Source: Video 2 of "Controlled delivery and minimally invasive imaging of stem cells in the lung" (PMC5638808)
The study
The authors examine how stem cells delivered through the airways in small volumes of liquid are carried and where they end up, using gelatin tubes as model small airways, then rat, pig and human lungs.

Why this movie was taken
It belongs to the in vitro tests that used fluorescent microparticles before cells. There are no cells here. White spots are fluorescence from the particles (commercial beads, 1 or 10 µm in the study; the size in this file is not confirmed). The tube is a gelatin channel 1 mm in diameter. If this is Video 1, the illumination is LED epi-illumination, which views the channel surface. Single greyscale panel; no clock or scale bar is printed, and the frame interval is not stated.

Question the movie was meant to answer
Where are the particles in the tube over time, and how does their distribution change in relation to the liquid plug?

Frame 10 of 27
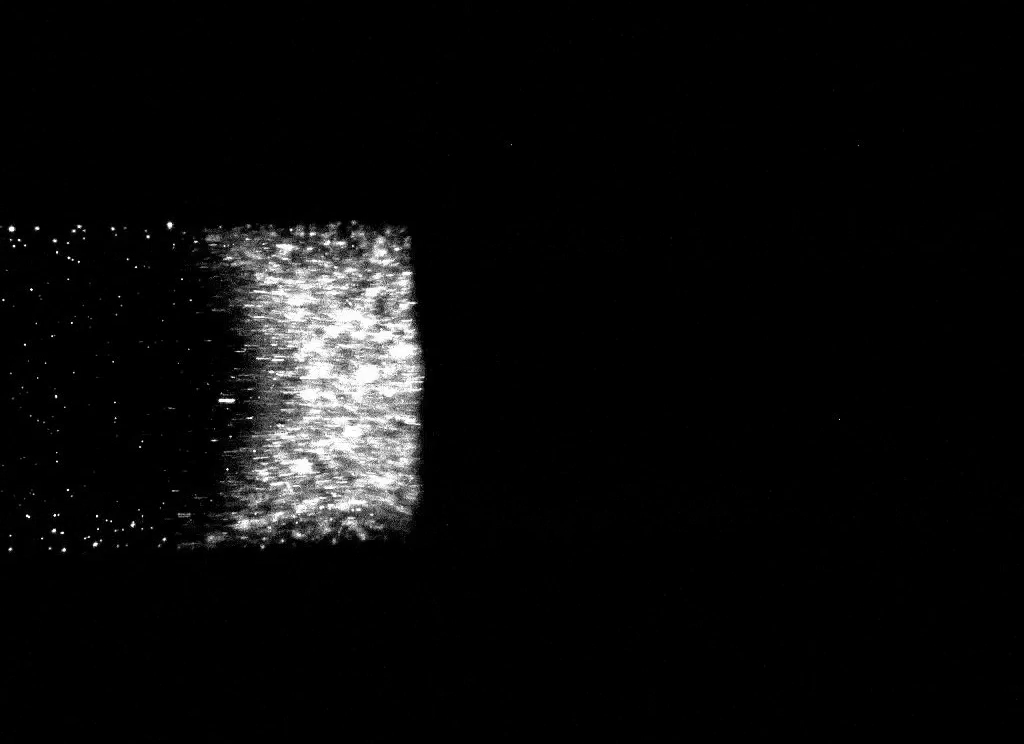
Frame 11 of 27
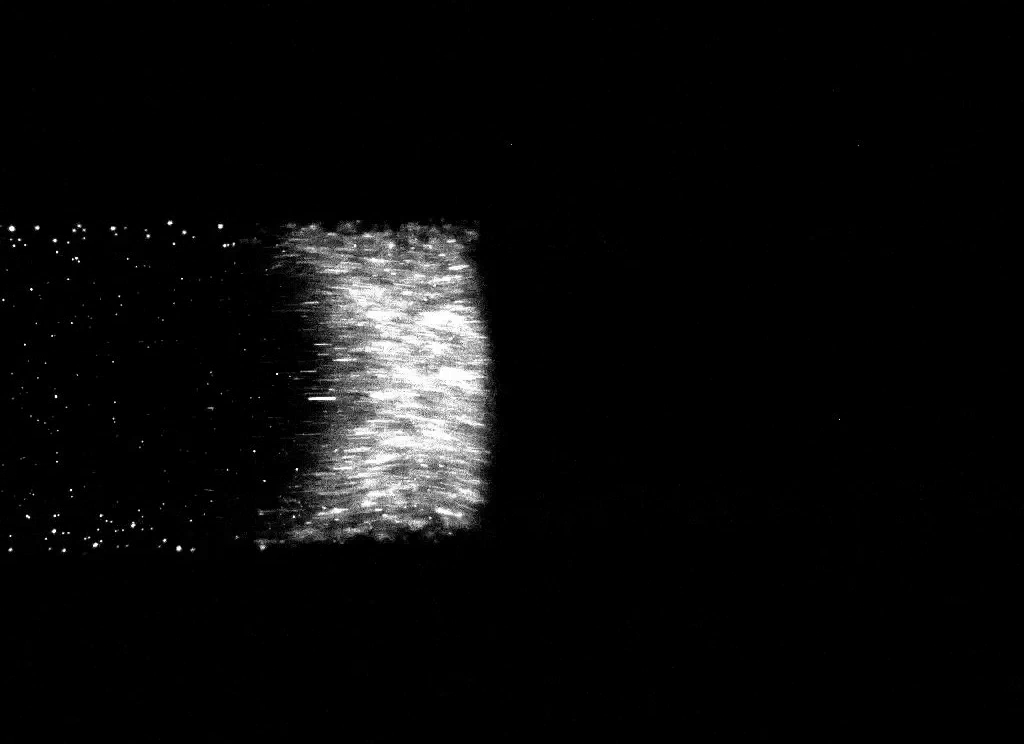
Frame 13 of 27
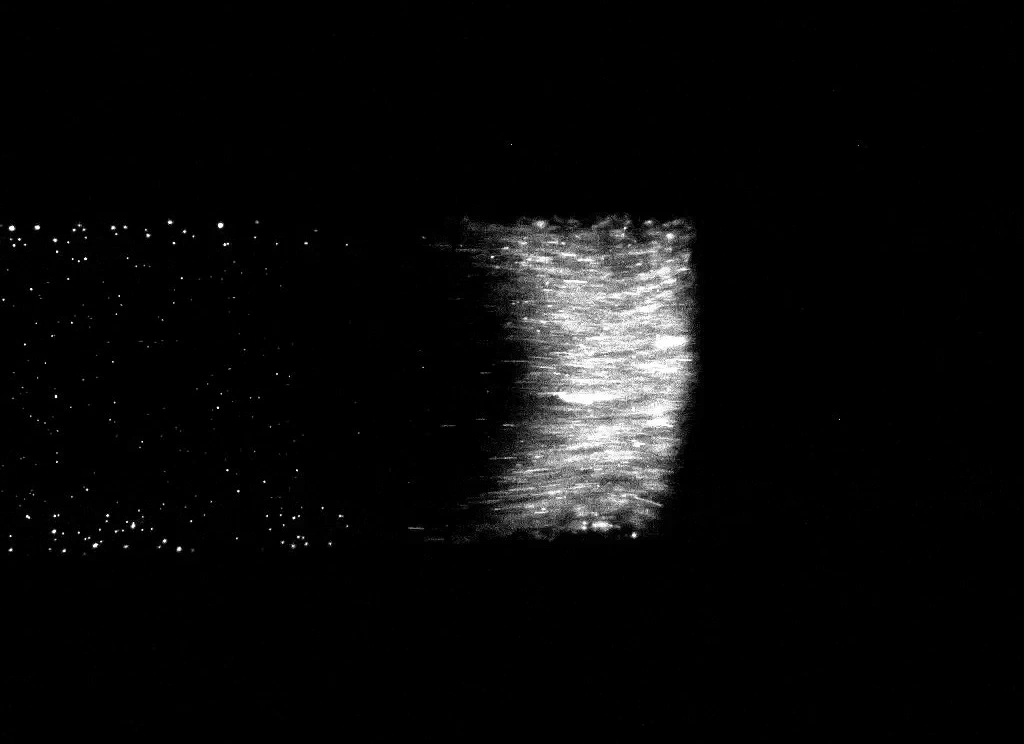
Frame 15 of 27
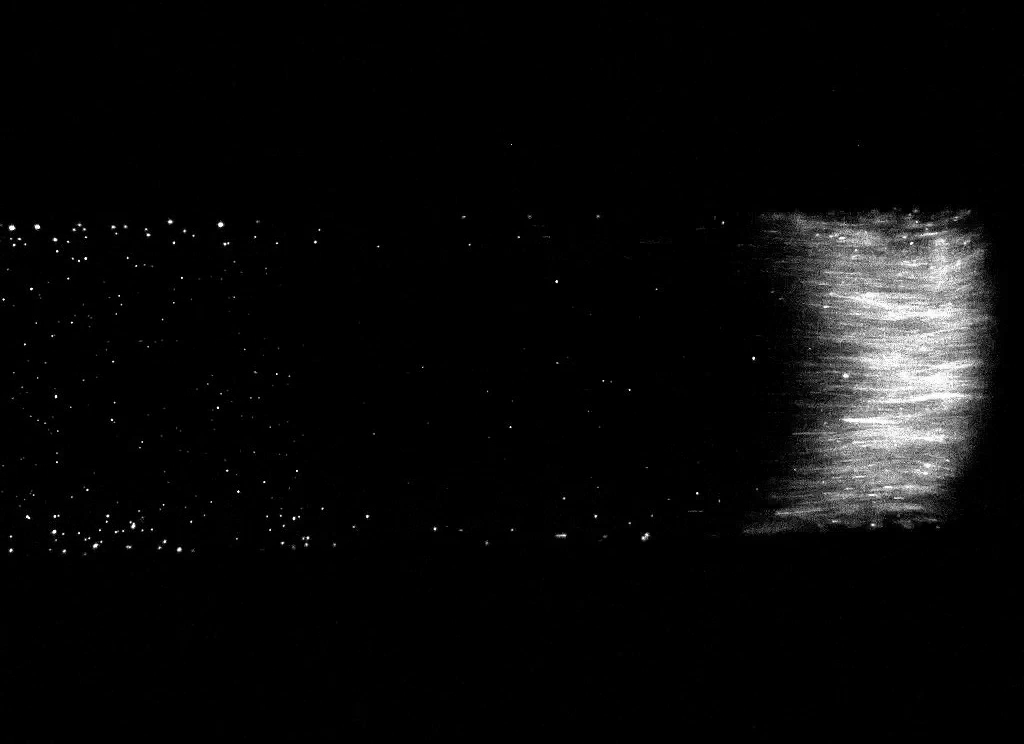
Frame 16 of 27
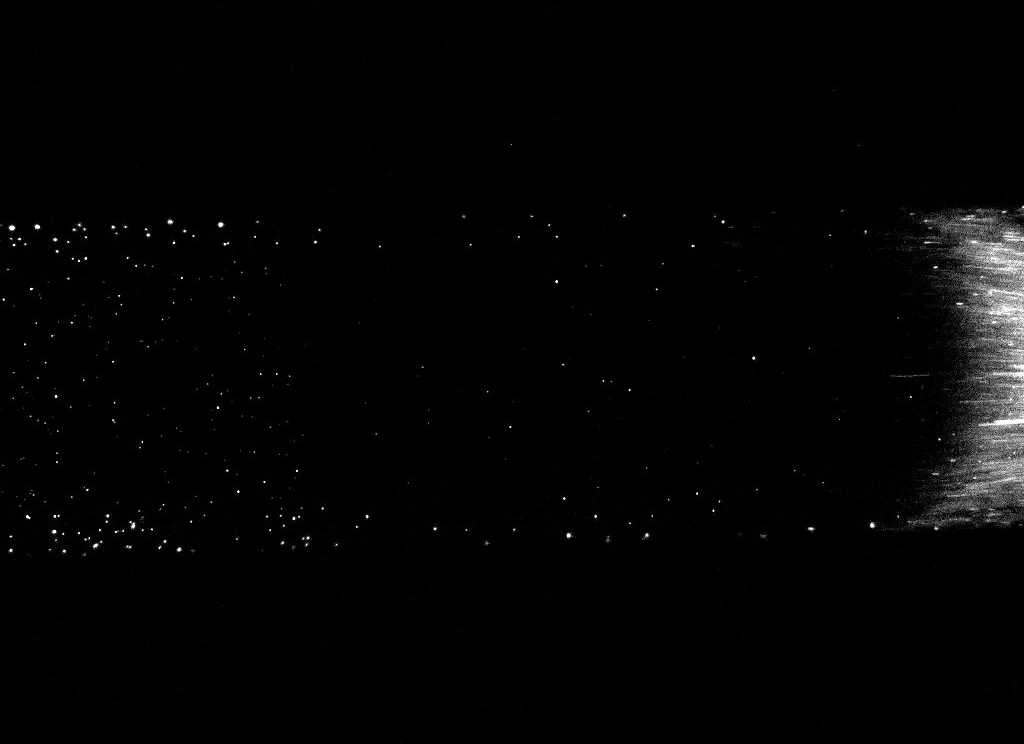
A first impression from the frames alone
The front's tilt reverses sign, roughly doubles per frame, then collapses. Seen: from the start to about frame 11 the front leads slightly along one side wall. By frame 12 it leads along the other, and by eye the lead then grows from about 0.04 to 0.1 to 0.24 tube diameters (frames 12, 13, 14). By frame 15 it is back to about 0.07. The notes treat this as a single local surge caused by uneven wetting. Inference: progressive, near-geometric growth over about a diameter of fresh gelatin also fits self-amplification, in which the leading side feels less resistance and takes more of the flow until surface tension or a wetter patch restores symmetry. A fast plug could then pick a side spontaneously, which would matter at an airway branch. Three growing points cannot establish exponential growth.

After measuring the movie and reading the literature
Liquid front lurches along one tube wall
In one run, as a bead-laden drop speeds up through a gelatin tube, one corner of its front falls behind while the opposite corner catches up and then lurches ahead for a single frame; uneven wetting of the wall is the likeliest cause, but the cause was not tested.

The cause of this event cannot be tested here: there is one plug, one run and one surge, and 0 of 4 other movies opened shows a plug travelling in a 1-mm tube. Repeats, rotation of the tube and finer time sampling would be needed.

What is seen is a drop of bead-laden liquid pushed through a gelatin tube. The first reader saw its front tilt one way, reverse, steepen about twofold per frame and recover, and suggested that the tilt feeds itself. The reversal and peak hold: upper-minus-lower front position moves from -0.03 tube diameters in frame 11 to +0.03, +0.10 and +0.23 in frames 12 to 14, in 30 of 30 analysis settings. Doubling per frame holds in 2 of 30. The recovery is overstated: frame 15 keeps 0.12-0.18, and no setting falls below half the peak.

Comparing each corner with the middle shows two histories. The lower corner falls steadily behind, from -0.03 in frame 11 to -0.14 in frame 15, pausing at frame 14. The upper corner catches up from -0.06 to level by frame 13, leads by 0.13 in frame 14, and is level again in frame 15. The surge is local: between frames 13 and 14 the upper corner moves 167 px while centre and lower corner move about 121, and the centre then overtakes it. The plug was accelerating throughout.

Part of the leading stretch has an unusually sharp edge, suggesting a contact line that moved forward and was then held. I infer uneven wetting at about 60%. Gelatin tubes are cast round a plastic tube that is slipped out, and other channels in the paper show wall striations or a flaw, though none is visible in this one.

Several measurements cut against me. The upper corner gained before the jump, so it was not wholly sudden. Front and rear tilt correlate weakly to moderately (median 0.45, six points). The topmost rows are equally sharp in other frames by some definitions. A speed effect on contact angle may explain the lower lag. Self-amplification is unsupported but not excluded: upper gains do not accelerate steadily, the lower lag pauses when it should grow fastest, and liquid displacing air is by established theory the stable direction.

The paper passages, Figs 1, 2 and 4, and the supplement pages viewed do not show or discuss a moving front. Plugs made irregular by unstable wetting are known (PMC6187746), as are local interface jumps at rough walls (PMC5496895). What remains new is one example, probably ordinary wetting.

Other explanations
1. Self-amplifying tilt (first reader), about 12%. For: the summed tilt rises over frames 12-14, and both corners contribute to that rise. Against: the upper corner's gains are +0.035, +0.018, +0.131, accelerating from first to second in only 1 of 30 settings; the lower lag barely changes at frames 13-14 (-0.005 D) when amplification should be strongest, then deepens while the upper lead vanishes. Established theory: a viscous liquid displacing air is the stable direction, and a longer wetted side meets more drag. The three-step frame sampling cannot exclude it.
2. Speed-dependent contact angle or inertia on a uniform wall, about 18% as the sole cause. For: speed rises 66 to 170 px per frame while the lower lag deepens. Against: a uniform wall should round both corners alike, and the upper corner does not lag at frames 13-15. It may contribute to the lower lag; not separable in one run.
3. Gravity sag, about 5% for frames 12-15. For: the camera axis looks horizontal, so image vertical may be gravity; the lower lead in frames 6-9 would fit. Against: constant gravity alone cannot reverse the tilt.
4. Imaging artefact (rolling shutter, blur, uneven brightness), about 5%. For: exposure unknown, streaks long, lower band dimmer. Against: holds with relative thresholds, the rear edge at frame 14 is not sheared, and faster frame 15 lacks the upper lead.

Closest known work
Nearest: PMC6187746 (opened by keyword passages). Liquid plugs in hydrophobic microchannels; near splitting, plug velocity and length fluctuate, and splitting is attributed to unstable wetting of the wall. Same: a plug driven through a gas-filled channel becomes irregular, blamed on wetting. Differs: 39-116 um glass channels, splitting from the tail; no front tilt in the passages read.
PMC5496895 (opened by keyword passages): air-water interface in rough fractures jumps up to five times bulk velocity and nearly halts at throats. Same: local jump and hold set by wall geometry. Differs: air displacing water, aperture changes.
PMC6818804 (opened by keyword passages): airway plug model; branch splitting set by speed and gravity. Differs: no spontaneous side choice in a straight tube.
PMC8722330, PMC11426425, PMC10053025, PMC12921542: search listings only.
Left as new: only the single example, a side-specific front lag plus a one-frame opposite surge in a 1-mm gelatin tube; no new mechanism.

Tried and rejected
Geometric doubling of the tilt: 2 of 30 settings. Collapse to 0.07 at frame 15: 0 of 30 settings below 0.1. My first claim that the upper corner had no growth before the jump was withdrawn: it gains in all three steps, 30 of 30. My first claim that the rear tilt stays within 0.07 everywhere was withdrawn: single settings reach -0.102. My first claim that the whole leading stretch is uniquely sharp was narrowed to rows 262-300. Stage drift: 0.2 px or less; repeated frames: none in transit. Bead excess at the upper wall: too few and post hoc. Autocorrelation streak lengths do not scale cleanly with speed, so exposure was not estimated.

